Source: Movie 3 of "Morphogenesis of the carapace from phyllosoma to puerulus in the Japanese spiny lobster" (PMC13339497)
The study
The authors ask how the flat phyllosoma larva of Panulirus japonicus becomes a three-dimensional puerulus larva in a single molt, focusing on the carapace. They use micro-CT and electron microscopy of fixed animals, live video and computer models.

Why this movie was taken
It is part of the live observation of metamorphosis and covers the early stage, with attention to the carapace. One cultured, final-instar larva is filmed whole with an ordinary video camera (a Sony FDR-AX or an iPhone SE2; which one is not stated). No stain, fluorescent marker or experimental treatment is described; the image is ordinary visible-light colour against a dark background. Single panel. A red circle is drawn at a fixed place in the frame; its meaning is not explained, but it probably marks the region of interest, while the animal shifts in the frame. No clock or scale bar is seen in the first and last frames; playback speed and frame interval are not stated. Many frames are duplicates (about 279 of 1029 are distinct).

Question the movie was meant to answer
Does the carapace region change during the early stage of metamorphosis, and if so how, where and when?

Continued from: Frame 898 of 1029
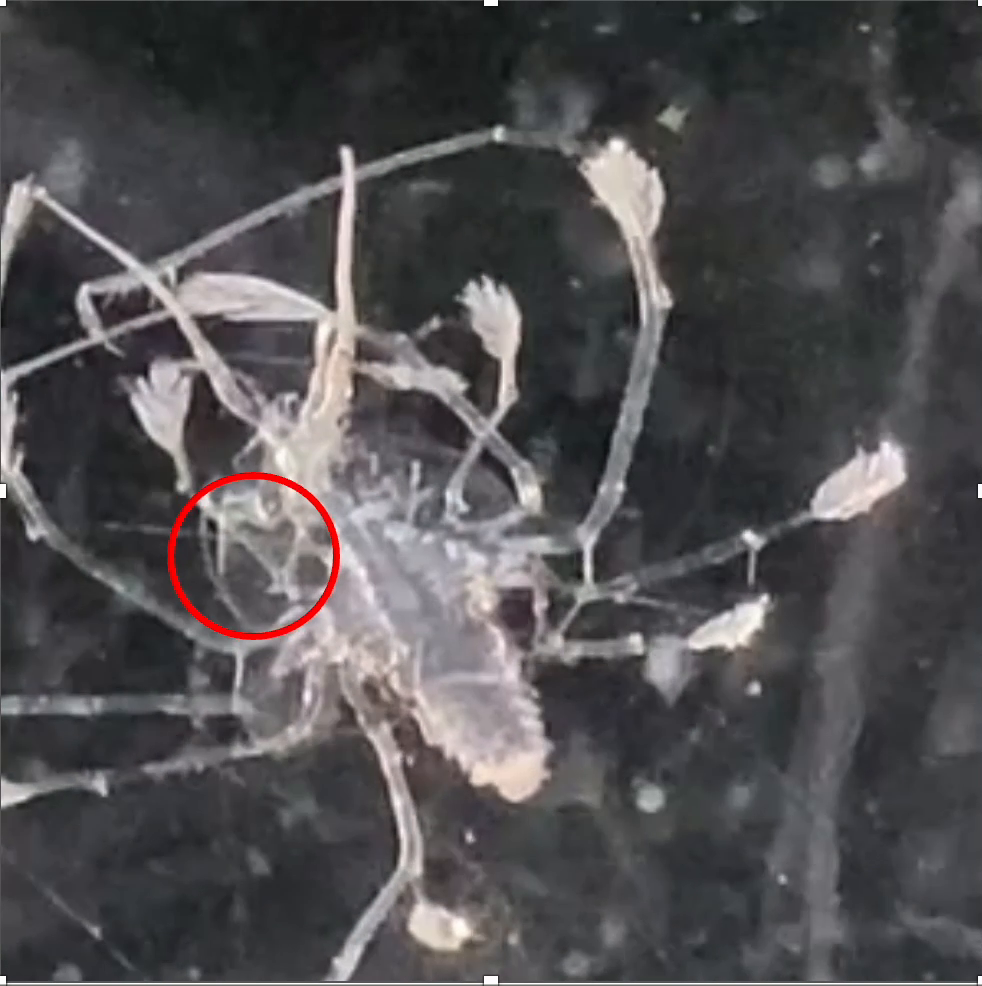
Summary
A phyllosoma becomes a puerulus in one molt. In crustacean premolt the old cuticle is detached and a new one forms over the epidermis beneath it [PMC3335404]. Here the body is already condensed at frame 1, so metamorphosis is probably under way. At frame 1 the shield margin beside the head reads as one edge. By frame 154 it has split into two lines. The gap widens most by frame 268 and slightly more by frame 379, then by only about a fifth more up to frame 898. The strip between the lines darkens almost to the level of the surrounding water by frame 394. From about frame 532 the inner line looks like a straight strand with a free end, and by frame 685 the sheet inside has become a distinct triangular flap.

Movement comes in two similar bouts. Abdominal extension (by 379 and 763) is followed by antennal convergence (still under way at 394; again by 814), abdominal shortening and antennal reopening (by 490 and 898). Frames 532–718 are mostly quiet. Legs and exopods keep their pose, and no split in the old shell is seen. The file opens and closes on held pictures, and real elapsed time is unknown.

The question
The movie answers partly. The shield region does appear to change: beside the head, within the circled region, one margin line becomes two, farthest apart just behind their front end and narrowing toward the leg bases. Widening is fastest before frame 268, before any visible abdominal or antennal effort, and never reverses clearly. With the darkening of the strip, this makes tissue withdrawing from the old cuticle the likeliest explanation. The authors' film of the whole process shows a comparable picture, a rounded inner edge lying inside a thin outer outline. Two doubts remain. A slow tilt could separate structures at different depths, and the inner line's later free end means it may be, at least in part, a slender limb under the shield. Without a clock or scale, rate and distance cannot be given, and neither downward bending into the puerulus carapace nor shedding is shown.

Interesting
1. Shield separation and visible movement are not tightly coupled. Most of the widening comes before the first bout, and neither bout brings a clear jump. Retraction may therefore rely on epidermal change rather than pumping. Confidence is low to moderate. Side-view imaging with fixed landmarks, plus blocking muscle activity, would test it.

2. The two bouts follow the same order and are separated by a long pause, while legs and exopods stay passive. The bend at an antennal joint (frame 814), undone by frame 898, points to muscle. In premolt isopods, fibers still tie tendon cells to the detached old cuticle [PMC3335404], so muscles could move an old sheath even after the epidermis has let go elsewhere. The legs may be inhibited, or may have lost such ties. Confidence is high for the repeated order, low for the cause of leg stillness. Muscle recordings and sections of antennal and leg bases would distinguish these.

3. The oblique edge inside the shield is visible well before frame 268 and keeps its place; what changes is that a second border joins it by frame 685 to outline a flap. It could be a fold that foreshadows how the sheet is packed, or merely a ridge or underlying limb. In another spiny lobster the digestive glands also retract from the shield edges before this molt [PMC4550925], so internal organs must be considered too. Confidence in a fold is low. Focusing through depth, then micro-CT of the same animal, would identify it.

